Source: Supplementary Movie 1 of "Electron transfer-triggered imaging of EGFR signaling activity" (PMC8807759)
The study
The authors build a nanoprobe (ETTE) to report activity of the EGFR signalling pathway in cells and mice. It is a persistent-luminescence nanoparticle (ZnGa2O4, chromium added in the synthesis) carrying ferrocene-modified DNA with an EGFR-targeting aptamer. The particle keeps emitting after excitation stops (afterglow), and the probe is designed so that electrons transferred from its target alter this emission.

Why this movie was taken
Other cell images in the paper are mostly of fixed cells at single time points; this one follows living cultured A549 human lung cancer cells over time, during a period the authors describe as cell division. Single panel, laser scanning confocal microscope. Red on black is taken to be the ETTE probe signal, which the authors call afterglow; no nuclear or membrane marker is evident. Added EGF or an inhibitor is not mentioned for this movie. Monitoring covers about 1.5 h; the frame interval is not given, and the first and last frames show no clock or scale bar.

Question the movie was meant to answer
How do the brightness and distribution of the probe signal in the cells behave over time, and what do the cells themselves do?

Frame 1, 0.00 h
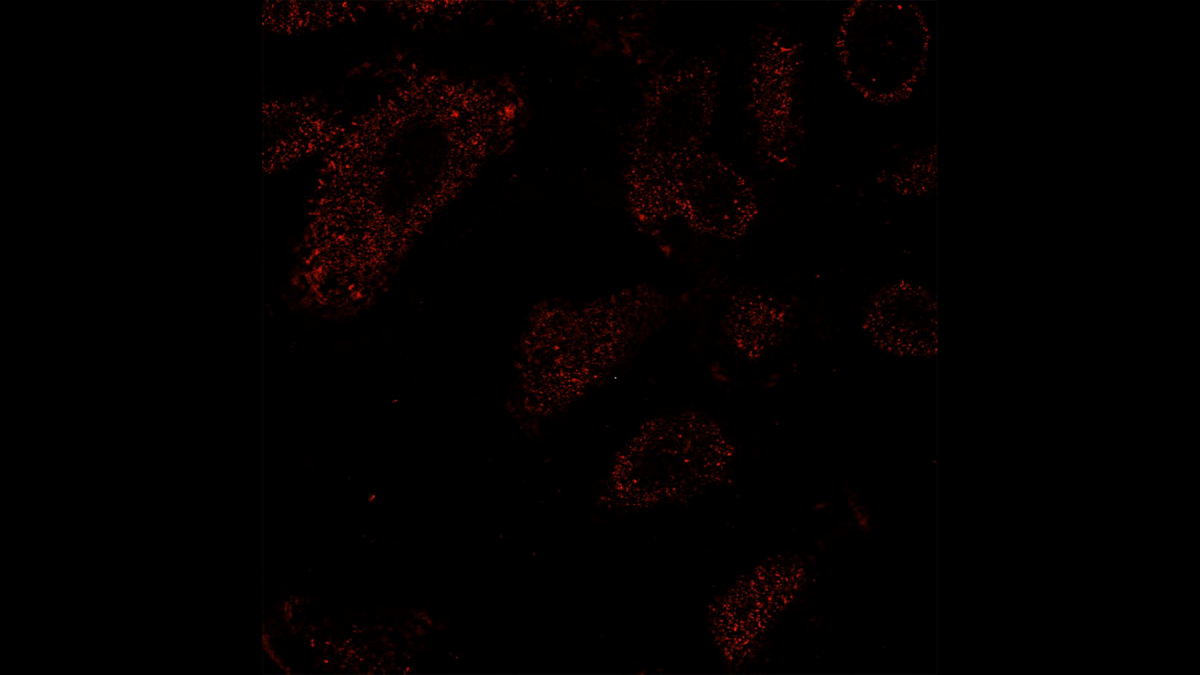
A549 cells are lung adenocarcinoma cells that carry EGFR on their plasma membrane. In epithelial cells generally, ligand binding makes EGFR dimerise and phosphorylate itself, driving RAS–MAPK and PI3K signalling toward growth and division, while endocytosis carries the receptor into endosomes for recycling or degradation. The probe's aptamer should bind EGFR and may be internalised with it. Its brightness therefore depends on how much probe a cell holds as well as on electron transfer, and this single channel cannot separate the two. The movie asks whether that signal changes as living cells go about their cycle.

At the start the cells are already loaded. Probe fills the cytoplasm as fine, separate puncta, as expected if much of it sits in endosomes or lysosomes, though no marker confirms this. The large spread cell excludes it from an oval region that is almost certainly the nucleus, so this cell looks to be in interphase, and it holds brighter clusters near its two ends, perhaps pooled vesicles or probe at the membrane. One rounded cell carries probe only in a thin rim around a dark interior. It could be rounding for mitosis, or be an optical section dominated by its nucleus. No cell is visibly dividing yet.

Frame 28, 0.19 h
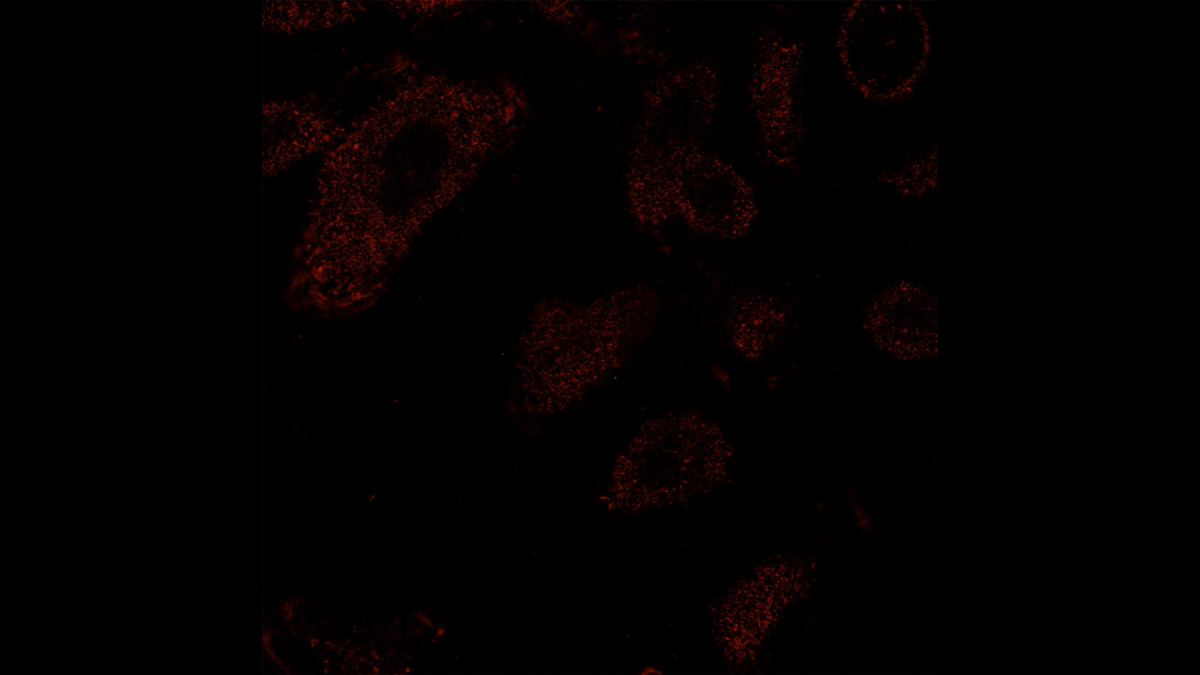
The large interphase cell is reorganising its edge and redistributing its probe. The bright clusters at its two ends have loosened, and curved bands of probe now outline the end farther from the nucleus. These look like membrane folds or ruffles of an active, actin-driven margin, where EGFR-bound probe could collect, though without a membrane marker this is a guess.

Across the cells, coarse puncta seem to give way to a finer, dimmer grain, but the vesicles did not do this. The movie holds one image unchanged until 0.15 h and then cross-fades into a later one; at 0.19 h the two are mixed about equally, so every punctum is shown at part strength. Total probe signal stays within about 1% of the start, so there is no loss for afterglow decay, bleaching or falling EGFR signalling to explain. In A549 cells, EGFR-bearing endosomes run along microtubules and gather near the nucleus over tens of minutes (PMC3447934), so puncta probably changed places between the two images, but their paths and speeds cannot be read.

The rounded cell keeps its thin rim and has not cleaved, leaving mitosis unresolved.

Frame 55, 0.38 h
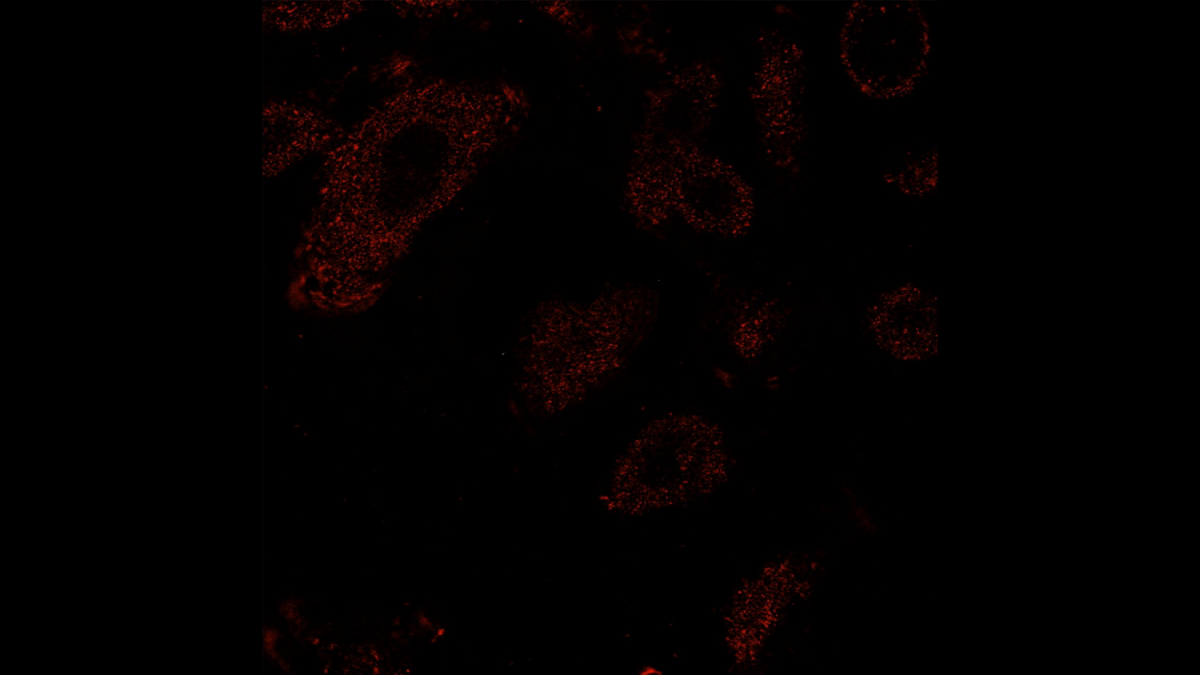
The large interphase cell keeps remodelling the end farther from its nucleus. The curved bands of probe there draw together at the outer tip, where a hook-shaped fold is beginning to fill into a compact patch beside small probe-free gaps. In A431 carcinoma cells, EGF-stimulated EGFR drives actin ruffles and macropinocytosis (PMC4453128). The gaps could be macropinosomes, or just spaces between folds, since no membrane or fluid marker is present.

Elsewhere, puncta look sharp again by 0.25 h, once the new image has fully replaced the first, and stay fixed until the next begins to fade in at about 0.36 h. Total probe signal is still within about 1% of the start, and most cells are within about 10% of theirs. The probe therefore gives no evidence of a change in EGFR signalling, and the persistence of cytoplasmic puncta shows that the cells are holding on to it.

One spindle-shaped cell narrows slightly along one side, probably by edge retraction. The large cell's nucleus stays largely probe-free, and the rimmed round cell neither elongates nor furrows, so no division is visible.

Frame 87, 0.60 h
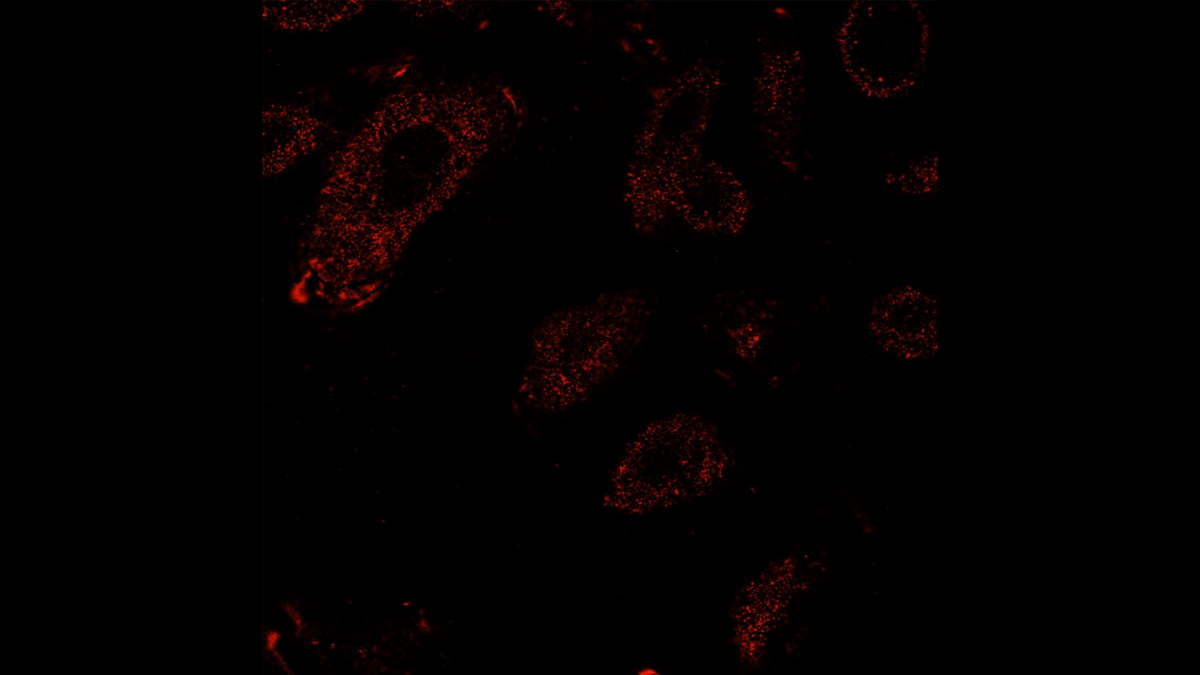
The large interphase cell continues to remodel the end farther from its nucleus. The hazy patch of probe at the tip condenses into a bright knob joined to the cell body by a short neck, while the curved bands beside it break into shorter streaks. The cell may be withdrawing this margin, with actomyosin pulling the membrane in and crowding folds and probe-bearing vesicles at a remaining attachment. A bleb or a folded ruffle would look similar without a membrane marker.

Puncta sharpen in most cells, the large nucleus gains a crisper border, and the upper cell of the touching pair now shows a probe-free oval, probably its nucleus. Because a slender neighbour dims meanwhile, a slight focus change explains this better than a shared rise in EGFR signalling, and may exaggerate the knob.

The pattern then barely changes from 0.45 h, again probably a held image. The pair more likely represents two interphase cells than a division, as no furrow formed, and the rimmed cell still has not cleaved.

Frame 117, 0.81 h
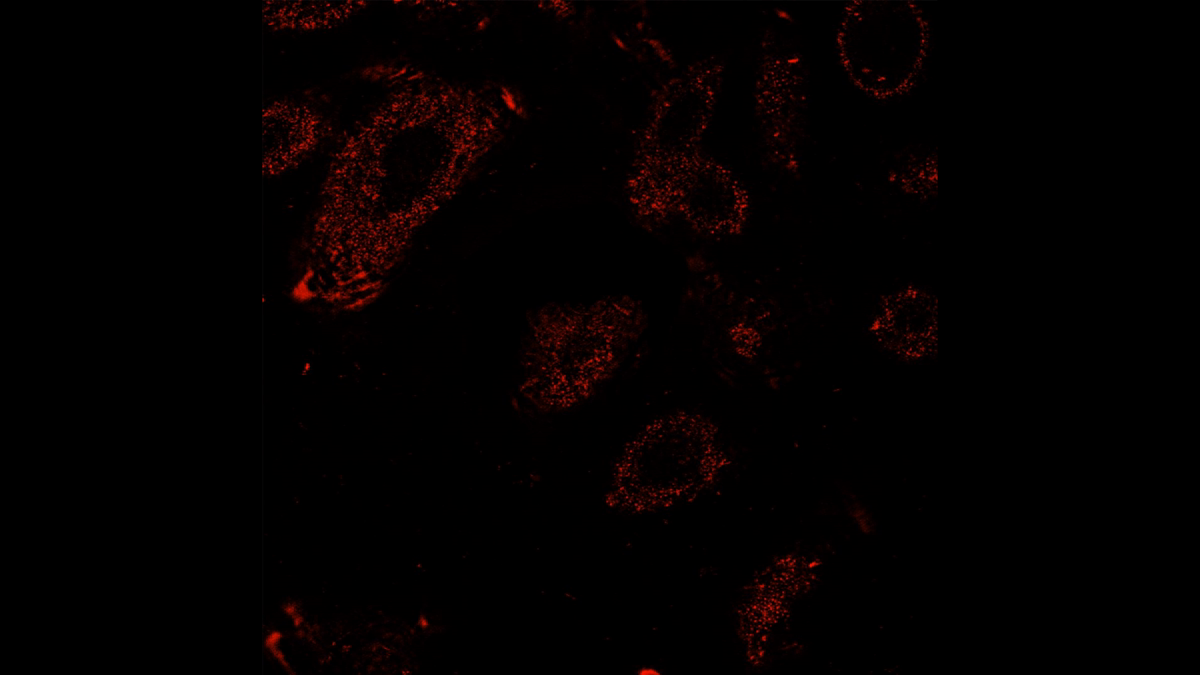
The large interphase cell keeps its far margin in place while folding it anew. The broken streaks there line up into stacked, curved bands, and the knob broadens into a wedge against the cell body. Since the tip has hardly moved inward, this weakens my earlier reading of withdrawal and favours ruffling or folding around a persistent adhesion. At the opposite end, a thin arc of probe thickens into a compact patch, perhaps another fold collecting EGFR-bound probe.

Probe signal rises by about 15% across the field, and nearly every cell shares in it, the lower oval cell excepted. The area they cover hardly changes, so each cell's sectioned cytoplasm carries more signal. A stronger probe response to EGFR activity would do this, as the authors propose, but so would a better-focused section or more probe in the plane.

The central spindle-shaped cell gains a ragged, dim fringe and a shallow notch along its upper edge, consistent with a remodelling lamella. Two other cells now show a clearer probe-free centre, probably their nuclei, so a focus change may contribute.

The rimmed cell still has not furrowed after about 0.8 h, making a nucleus-filled optical section likelier than mitosis. The new image is complete by 0.65 h and then held.

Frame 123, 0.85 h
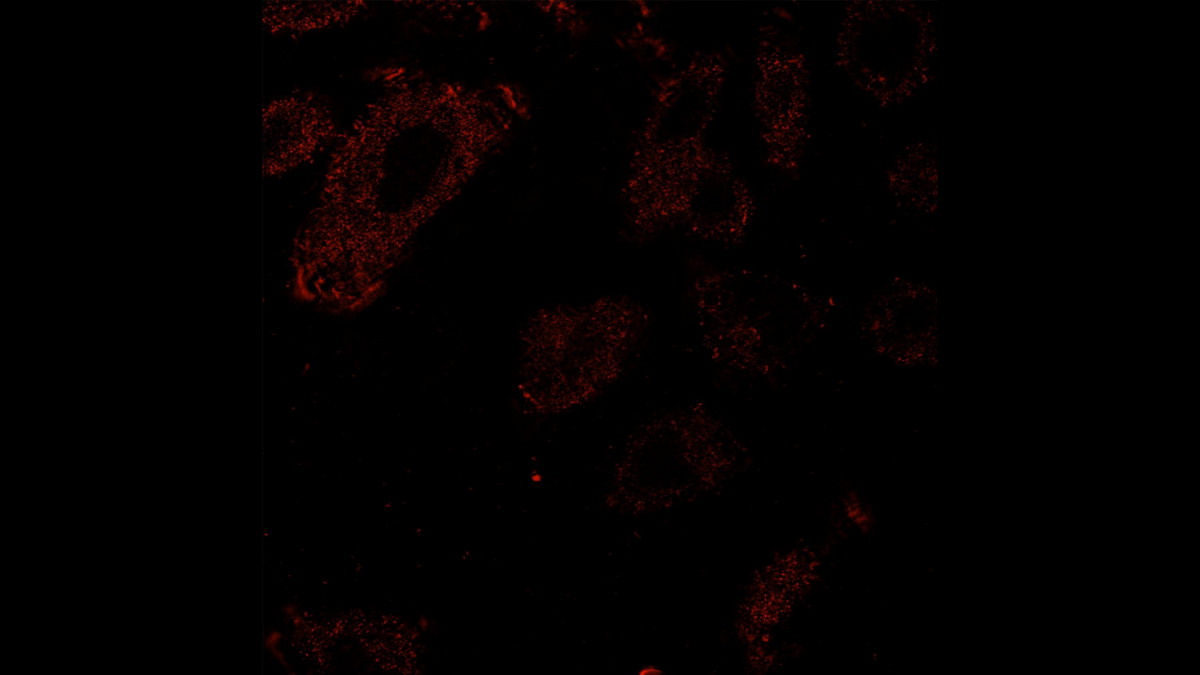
Several cells now show more of their spread, probably basal cytoplasm, most simply because the optical section has moved toward the substrate. The round rimmed cell shows this best: its thin rim has become a broader, ragged belt of puncta around a still probe-free centre, with no furrow. This strengthens the interphase reading, since a mitotic cell would probably stay smooth and round. The cell below the touching pair, earlier a small cluster, now shows a wide, sparse outline, and the spindle-shaped cell at the bottom has a streaky patch beyond its upper end, perhaps the foot of a protrusion.

In the large cell, the wedge and stacked bands at the far margin give way to a slim, curved rim, either ruffles flattening or a lower slice through them.

Probe dims in the lower oval cell but brightens in the slender upper one, so no shared EGFR signalling trend follows. Old and new puncta cross-fade in place, so the true speed is unknown.

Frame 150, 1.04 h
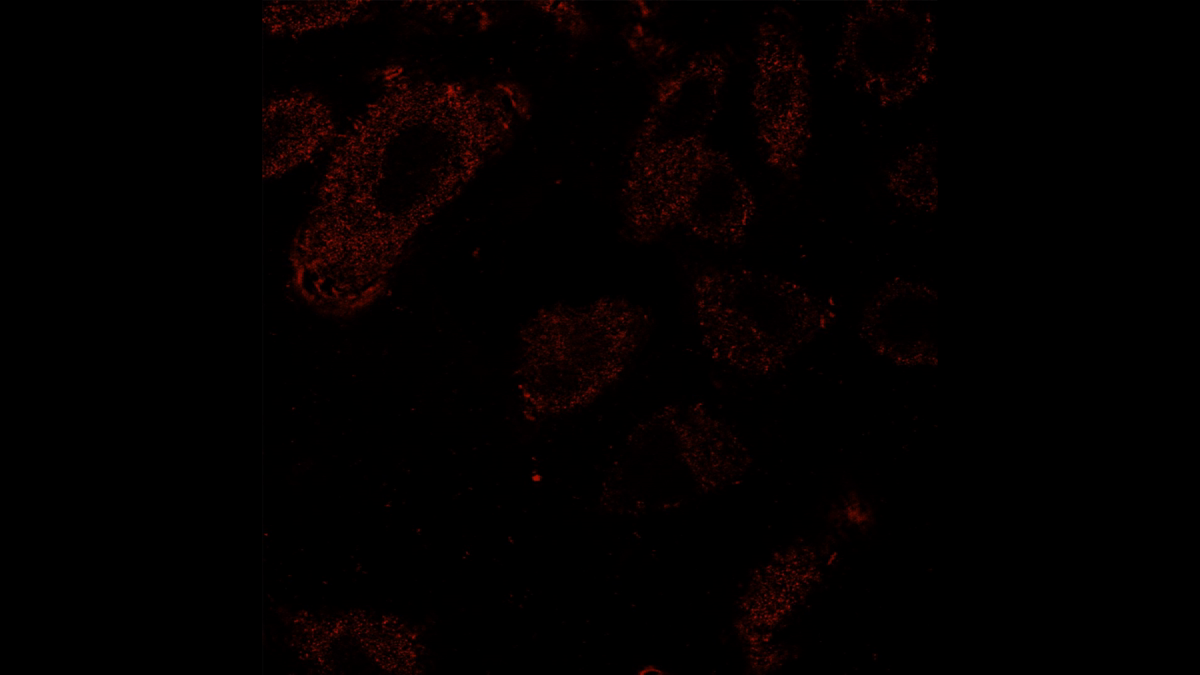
The cells still look like an interphase population, and several now show nuclei that were hidden before. The cell below the touching pair loses its central cluster and becomes a broad band of puncta around a probe-free oval, and its neighbour at the field edge also becomes a hollow ring. This fits a section passing from cytoplasm above the nucleus down to nuclear height, so my earlier "basal cytoplasm" was too low for these cells. The rimmed cell still has no furrow.

In the lower oval cell, puncta fade from one flank but persist on the other, which by 0.90 h holds about twice as much probe. Endosomes may have gathered to one side, though a nucleus-filled slice is simpler.

The large cell keeps its curved far rim, with probe-free gaps behind it, suggesting a persistent folded margin. A few streaks collect at the tip of the cell below the pair, perhaps at a protrusive edge.

Total probe signal stays within about 3% over this interval, so the earlier shared rise has not continued. The finer, dimmer grain at 1.04 h is a new image fading in over one held since 0.90 h, not puncta changing.

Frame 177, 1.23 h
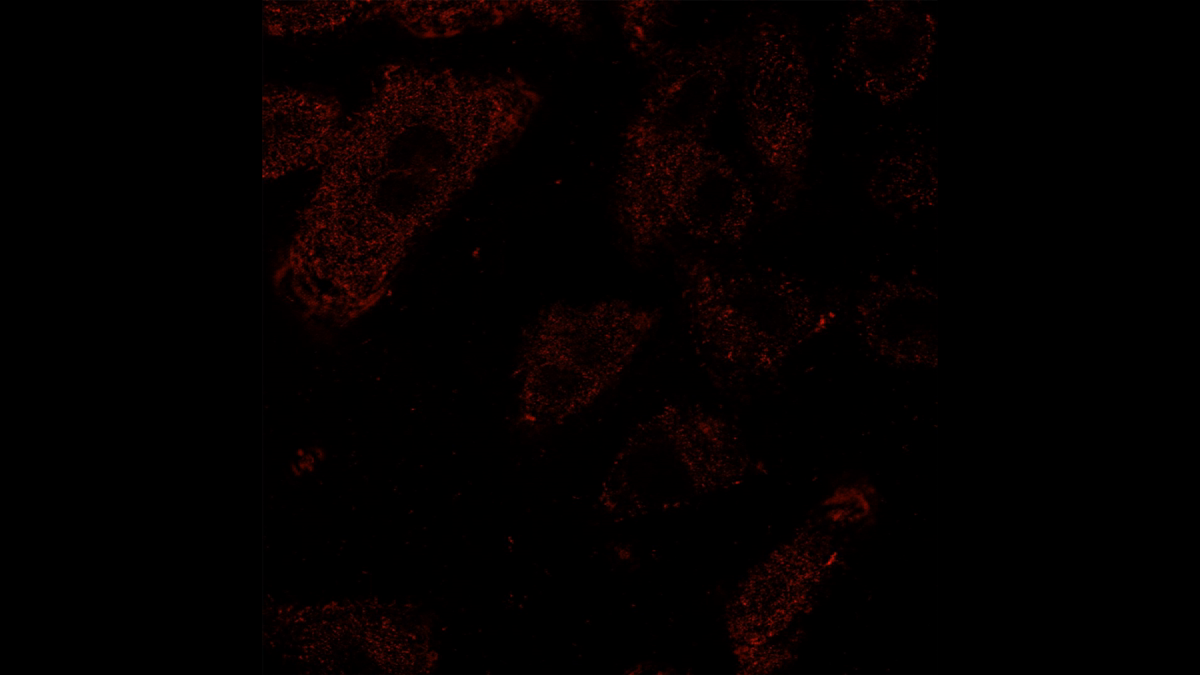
The large cell now shows two probe-free ovals where I described one nucleus, separated by a thin, probe-bearing strip of cytoplasm. The nucleus is undivided in the image held until 1.20 h, where the future strip carries only about a quarter of the cytoplasmic signal; by 1.23 h, as the next image fades in, it carries about 60%. My single-nucleus reading may therefore be wrong: the cell is probably binucleate, or has a deeply lobed nucleus cut where its lobes part. Nuclear division within this interval is less likely, because the two ovals together span the same length as the single one did and the cell stays flat and spread, without mitotic rounding or a cleavage furrow. A DNA marker would settle it.

Several cells also show wider margins. The large cell gains an outer fold beyond its curved far rim and fills out its opposite tip, while the bottom spindle-shaped cell's detached patch becomes a brighter, hooked fold, probably a ruffling protrusion. Lamellae may be extending, but a section closer to the substrate would broaden outlines and separate nuclear lobes together.

Total probe signal has begun to climb, by about 20%, led by the large cell, the bottom spindle-shaped cell and cells at the field's edge, while several neighbours stay level. That unevenness fits a changed or tilted section as well as rising EGFR activity.

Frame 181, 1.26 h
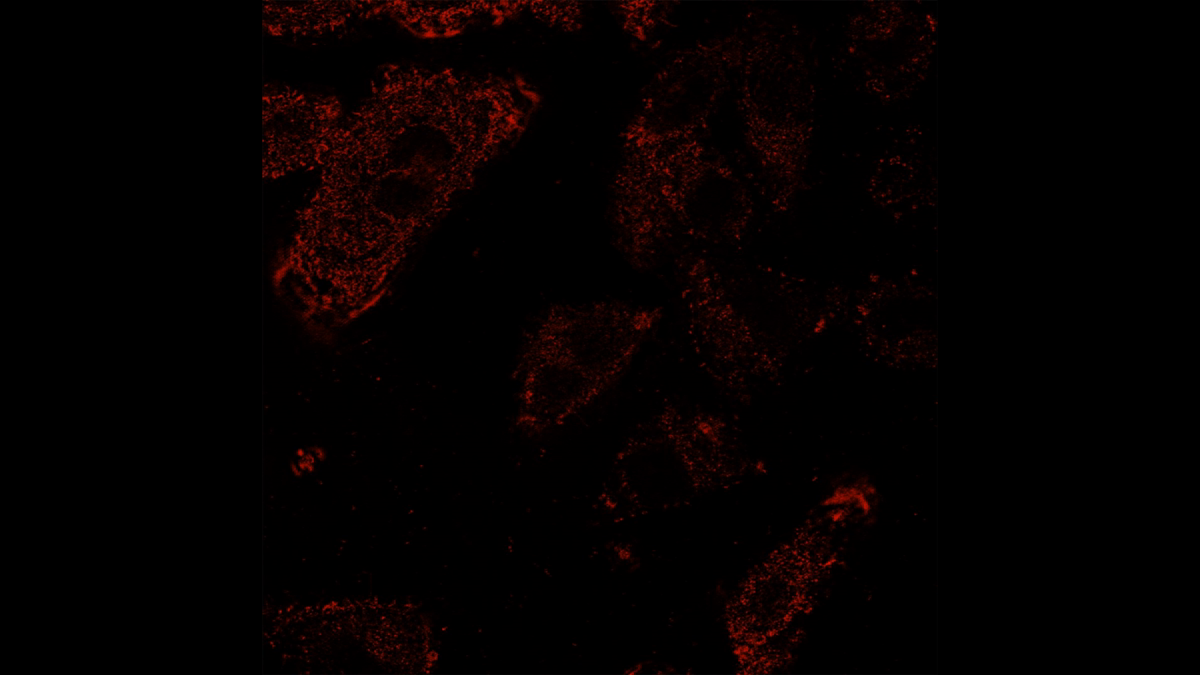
The large cell keeps its two probe-free ovals side by side while staying flat and spread, which strengthens the binucleate or lobed-nucleus reading over a division in progress. The strip between them brightens to nearly the level of the cytoplasm and widens into a soft patch toward one side. It could be vesicles pooling near the centrosome and Golgi, where recycling endosomes often gather, or cytoplasm above or below the cleft entering the section.

Total probe signal climbs by about another fifth. In the large cell, puncta join into short, thread-like rows, and probe sharpens along the curved far rim, outer fold and opposite tip. Probe-bearing membrane may be concentrating in these margins, but a section nearer the cell surface would do the same.

The bottom spindle-shaped cell's hooked fold also condenses, carrying more than half as much signal again. The central spindle-shaped cell dims inside and keeps probe along its edge and tip, and the slender upper cell loses it mainly from its upper half. Because one image is cross-fading into another taken probably some 12 minutes later, none of these changes need have happened within two minutes. Gains in some cells beside losses in parts of others fit a shifted or tilted section better than a uniform rise in EGFR signalling.

